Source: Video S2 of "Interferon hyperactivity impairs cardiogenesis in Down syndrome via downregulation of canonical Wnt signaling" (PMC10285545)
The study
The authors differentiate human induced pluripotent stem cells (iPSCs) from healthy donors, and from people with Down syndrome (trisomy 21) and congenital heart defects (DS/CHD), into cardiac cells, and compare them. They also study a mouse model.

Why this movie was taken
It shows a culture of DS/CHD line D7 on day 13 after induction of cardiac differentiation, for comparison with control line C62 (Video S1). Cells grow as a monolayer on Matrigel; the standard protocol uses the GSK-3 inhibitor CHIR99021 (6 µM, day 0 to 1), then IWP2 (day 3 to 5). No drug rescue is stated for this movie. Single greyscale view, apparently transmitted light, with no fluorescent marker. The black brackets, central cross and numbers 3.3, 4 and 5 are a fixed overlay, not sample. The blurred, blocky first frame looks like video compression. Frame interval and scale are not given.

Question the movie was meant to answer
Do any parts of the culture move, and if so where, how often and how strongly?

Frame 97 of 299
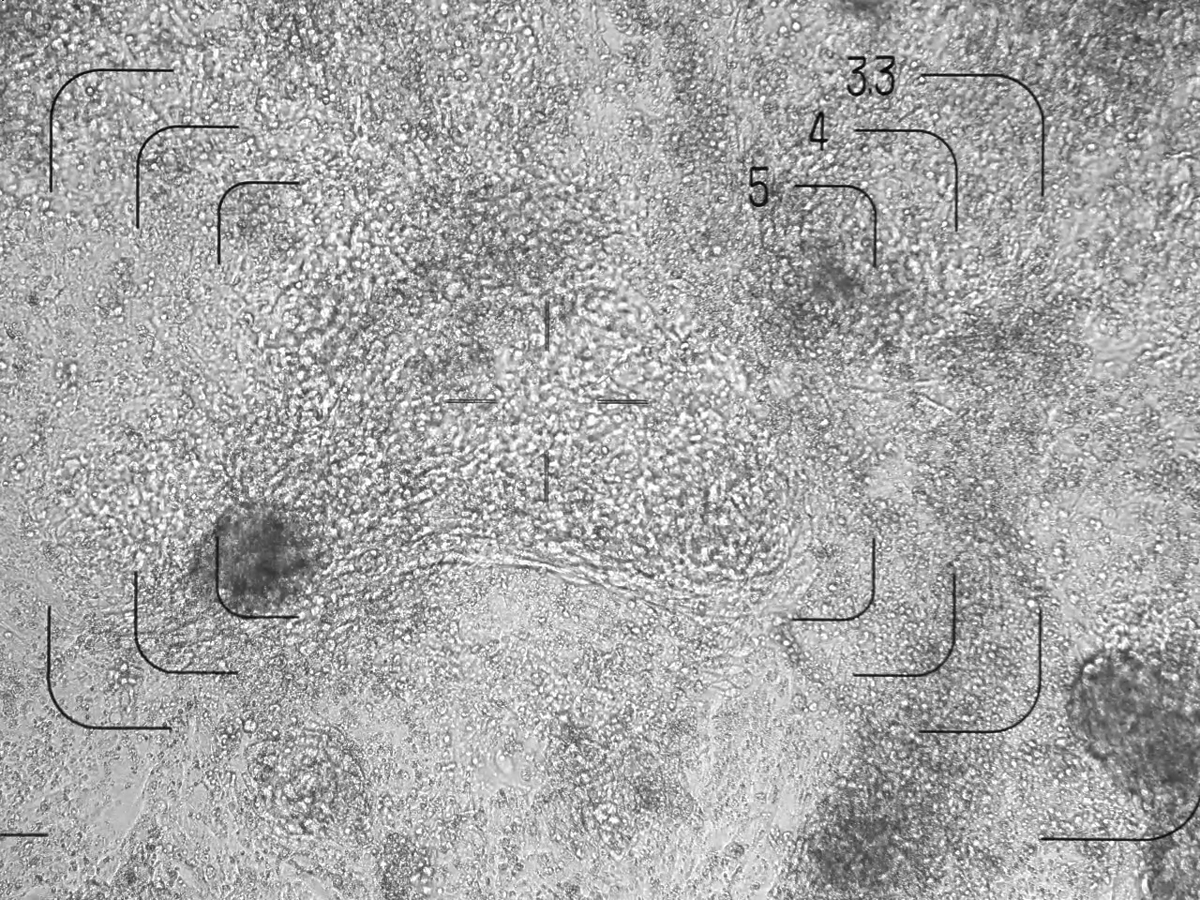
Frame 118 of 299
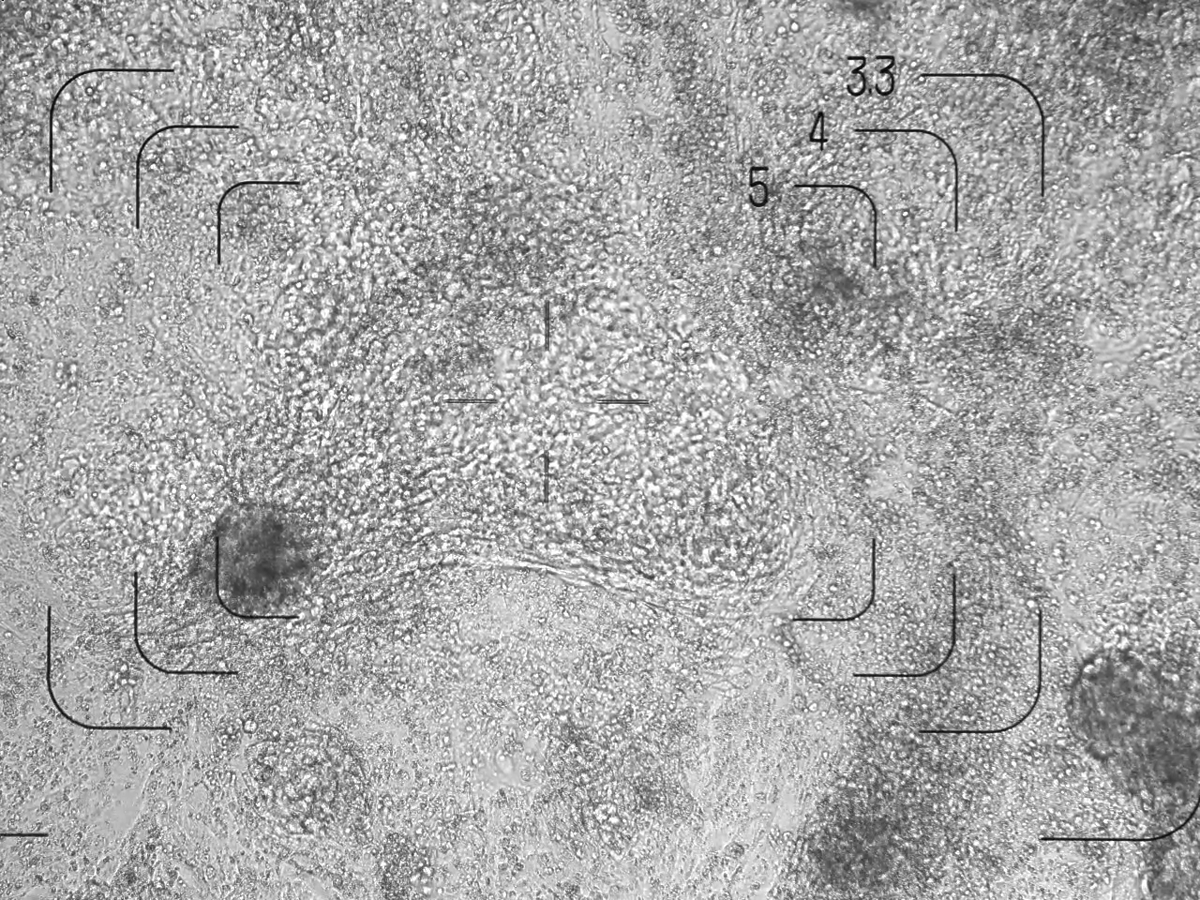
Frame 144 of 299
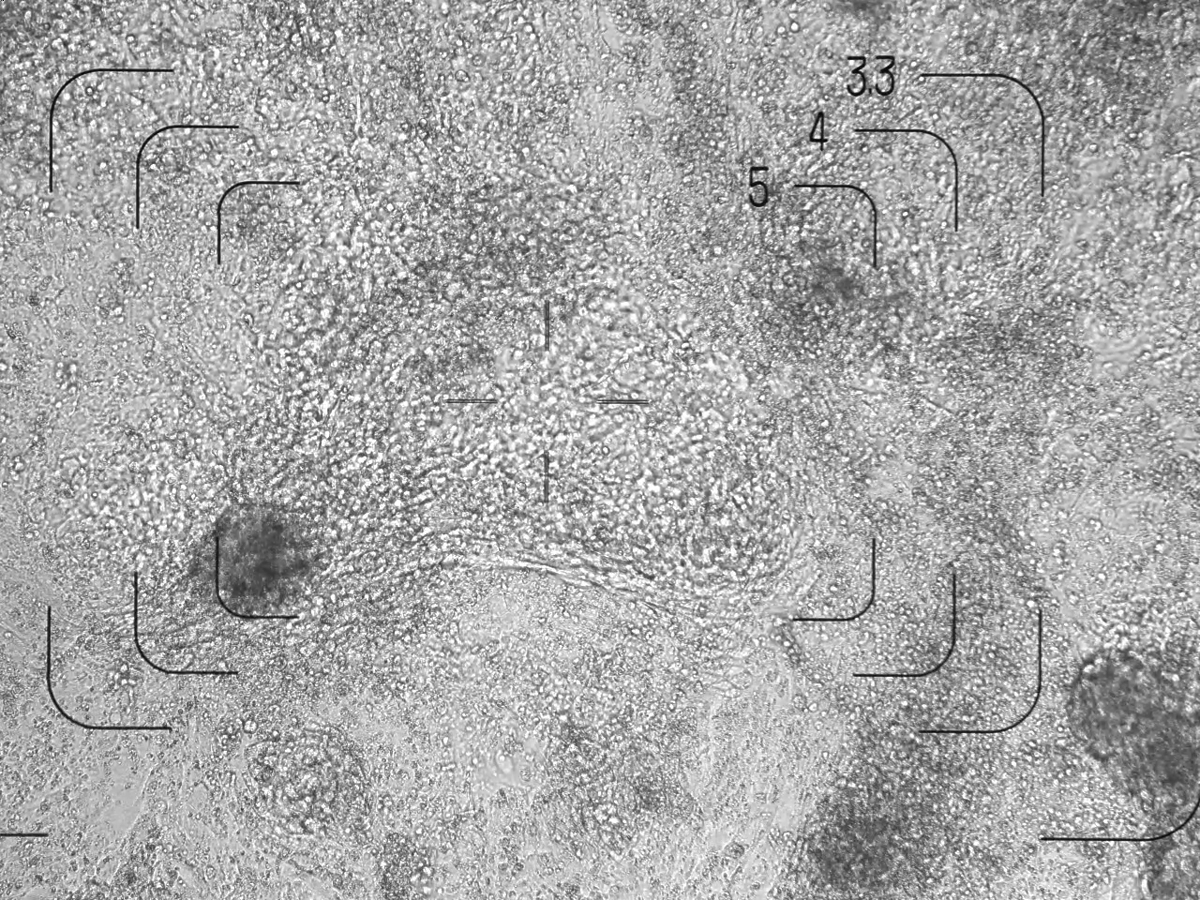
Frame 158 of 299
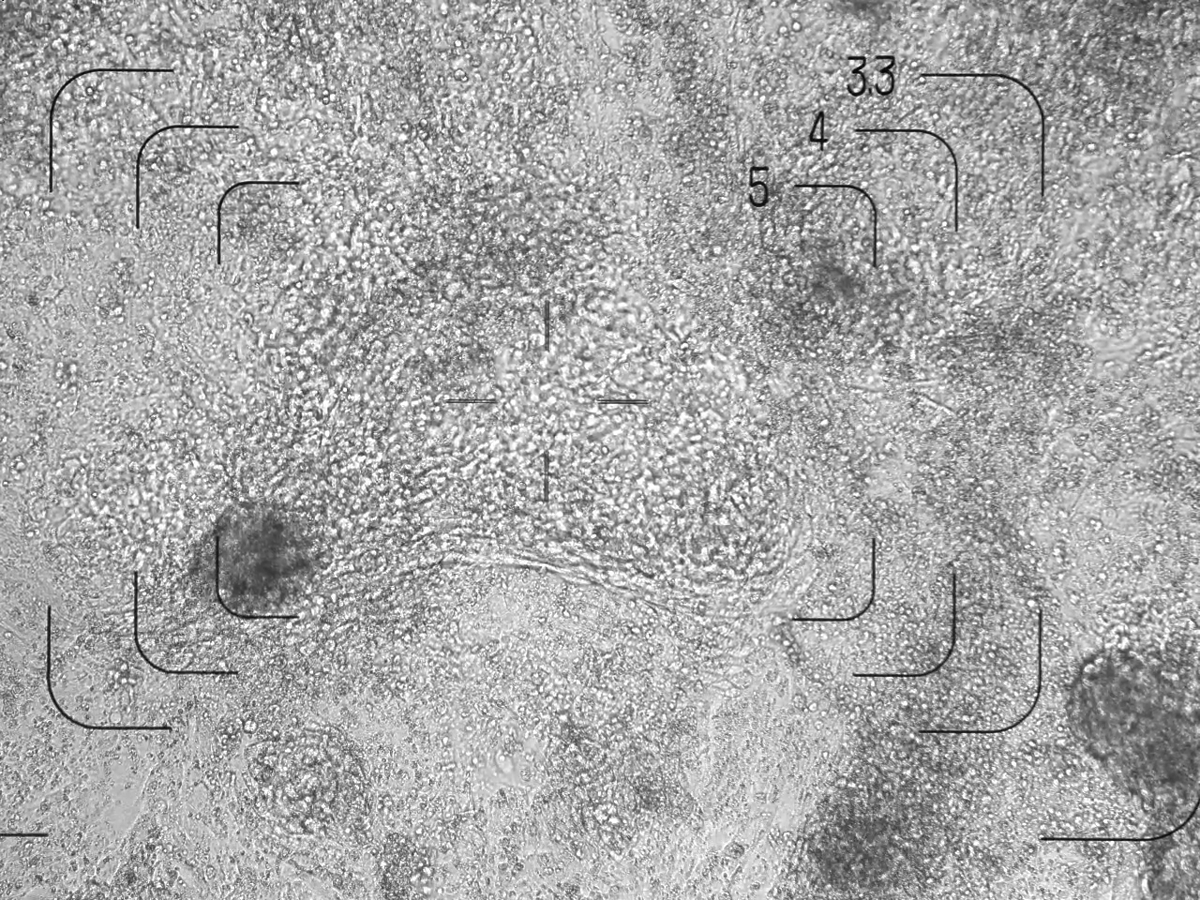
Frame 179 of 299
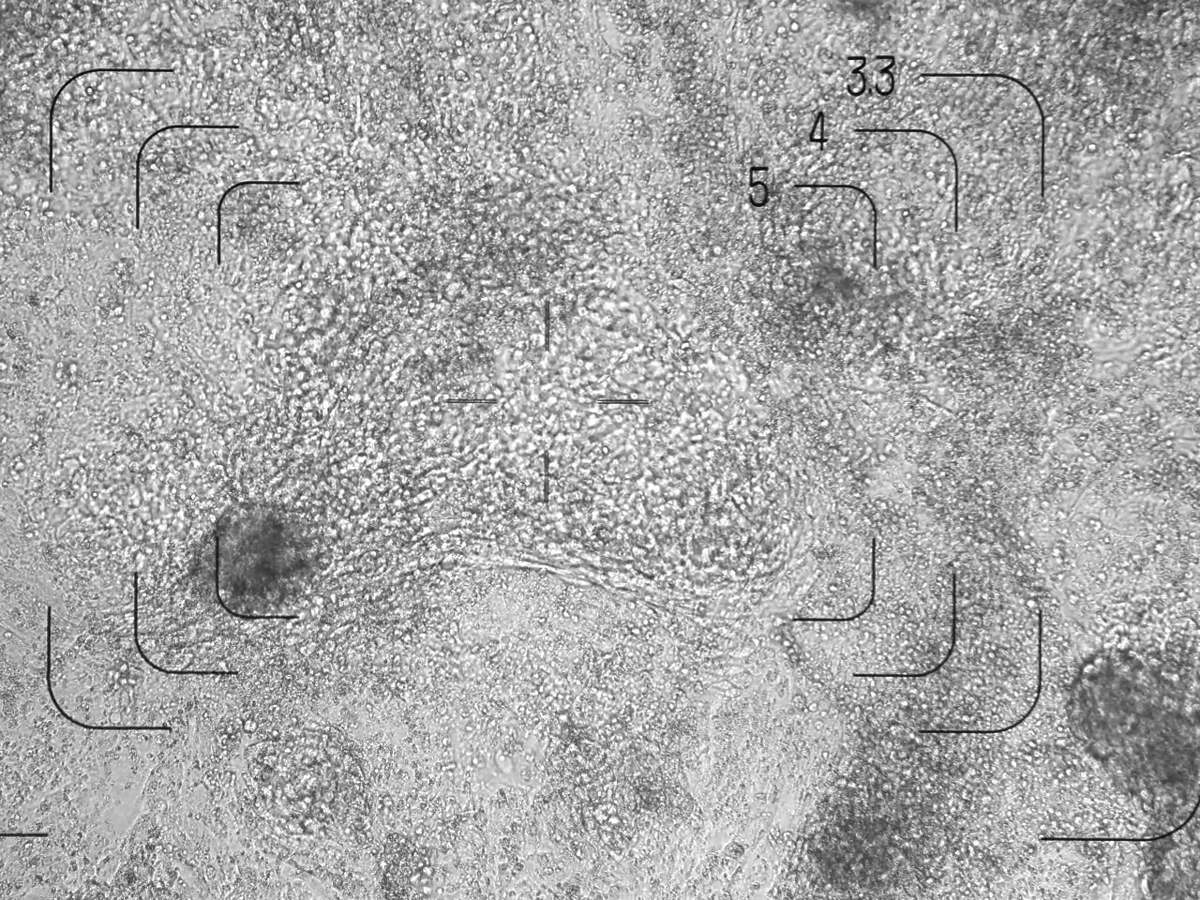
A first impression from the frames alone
A small patch contracts once for every two beats of the main muscle, after a long, repeated delay. Seen (small shifts timed in the notes, too fine to read from the contact sheets alone): the clump contracts at about frames 89-129 and 229-269. Each onset comes 9-10 frames after a main onset (80 and 219), and the clump does not answer the beats at about 10 and 147. The gap of about 140 frames is twice the main interval. Known: 2:1 block with a long delay occurs where a small source must excite cells through poor coupling. Inference: the clump may be driven through a weak bridge. Its contraction lasts only about 38 of the 70 frames between main beats, so contraction length alone does not explain the skipped beat. Excitability would have to recover later than relaxation, or the current reaching the clump would have to be marginal. A stretch trigger is also possible, because each onset falls while the main muscle is holding the ridge inward. Two events cannot exclude a separate slow pacemaker that falls in step by chance.

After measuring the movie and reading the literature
A small heart-cell patch skips alternate main beats
In a dish of Down syndrome heart cells, a small patch contracted about ten frames after two of the four complete main beats and not after the other two; it may be weakly wired to the main muscle, but two events are too few to rule out a slow rhythm of its own.

The decisive tests (pacing, cutting the layer, a longer record) cannot be run on a finished video, so the cause is untested. The observation itself is real. A clump below the ridge shortens after 2 of 4 complete main beats, at frames 89-90 and 229-230, each time 9-10 frames after the main muscle starts. The deformation pattern is nearly the same in both (r=0.94); two quiet areas show no repeat. At the beats near 10 and 147 the clump is only tugged, although the opening frames are degraded. The video refresh at 251 comes well after the second onset.

Several measurements go against a simple 2:1 reading. With two events, a clump keeping its own slow time would match its delays within one frame in about 4% of cases, a figure worked out after the pattern was seen. A neighbouring patch contracts once, from about 101 to 165, and shows no ratio. Motion in the clump begins in its centre and lower part, not at the ridge-side edge. About a quarter of the contraction remains at beat 147, so the first reader's point that contraction length cannot explain the skip is weakened. Stretch is not excluded: raw pull was at least as large at the skipped beat 147, but deformation was greatest just before the first onset and smaller after 147.

The best support comes from one other culture, mmc6. There a lower-right area contracts 16 times, 15 of them 5-7 frames after a main beat, and drops about every third beat. A lower strip follows that area within one or two frames 9 of 9 times, but misses all 7 beats arriving 12-13 frames after one it answered, and answers both arriving after 16 and 18 frames. That looks like recovery-limited following, though it too is contraction timing, not voltage. In mmc5 a region lags by 7-8 frames in 7 of 7 beats. The C62 control showed no dropped-beat region; two movies were undecided.

I therefore put weak coupling at about 55% for the clump, an independent pacemaker at 30% and stretch at 12%. With one field per condition, nothing here bears on trisomy or on the drug. The source figures viewed show per-cluster calcium and time to beating, not regional timing; the text passages found do not report it. Loss of synchrony through fibroblasts (PMC3123623) and N:M entrainment of human iPSC heart cells (PMC12900431) are in print, so this is a new case of a known kind.

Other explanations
(1) Independent slow pacemaker, period about 140 frames, in step by chance (about 30%). For: the second patch contracts slowly and without a ratio (1 event); motion starts inside the clump. Against: with random phase, delays matching within 1 frame have chance about 0.04, within 2 frames about 0.07, computed after the pattern was seen. A pacemaker nudged by the main beat lies between this and the leading account. (2) Stretch trigger (about 12%). For: in the deformation projection the clump is most stretched just before both onsets (-0.22 at 88, -0.16 at 228), compared with -0.09 to -0.10 after beat 147; after beat 10 it reached -0.17 without firing. Against: that -0.17 failure, and the raw vertical pull at the skipped beat 147 (-0.076 px) exceeds the pull at the answered beats (-0.058, -0.054). The two measures disagree, so stretch is not excluded. (3) Passive motion or compression artefact (about 3%). Against: contraction outlasts the main beat by about 20 frames, has the same pattern twice, and is absent from two quiet areas.

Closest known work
Nearest opened: PMC3123623 (passages): cardiomyocyte networks joined by fibroblasts on a chip; the bridge slows the signal about tenfold and synchrony is lost and regained. Same: muscle patches joined through poor conductors fall partly out of step. Differs: engineered networks recorded electrically, delays in milliseconds; no 2:1 response in the passages read. PMC12900431 (opened, a check, passages): stimulated hiPSC cardiomyocyte spheroids show N:M entrainment; 2:1 and 3:1 locking is inferred in patient rhythms. Same: ratio locking of human iPSC heart cells. Differs: imposed optical stimulation, not neighbouring tissue. Left as new: only that such partial following is visible, unreported, in this study's day-13 videos. Seen as search abstracts only: PMC9541716 and PMC5797104 (stretch and mechanical entrainment); PMC5081362 and PMC7113375 (non-excitable cells slow conduction).

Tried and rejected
Residual contraction at frames 8-12 as a sign of an earlier clump event near -51: the answer depends on smoothing (about -0.06 versus -0.14 to -0.36) because the opening frames are degraded; no claim. Hence beat 10 is the weaker of the two skipped beats. Raw pull size as the cause of skipping: not supported alone, but the deformation projection partly favours stretch. The mmc6 pattern as a fixed 3:1 to the main beat: holds for the first 5 strip events only; of all 9, two (206 and 223) miss the 6-7 frame delay, and 222 is the one lower-right onset that misses the 5-7 frame delay; the lower-right area fits better as the strip's driver. Dropped-beat screen: flags 76 of 251 active blocks in mmc4, which moves beyond the tracker's range, and 9 of 1198 in mmc8, in a low-motion area; neither is counted. Right-edge off-beat signal near frame 103: probably early relaxation of main muscle (inference).

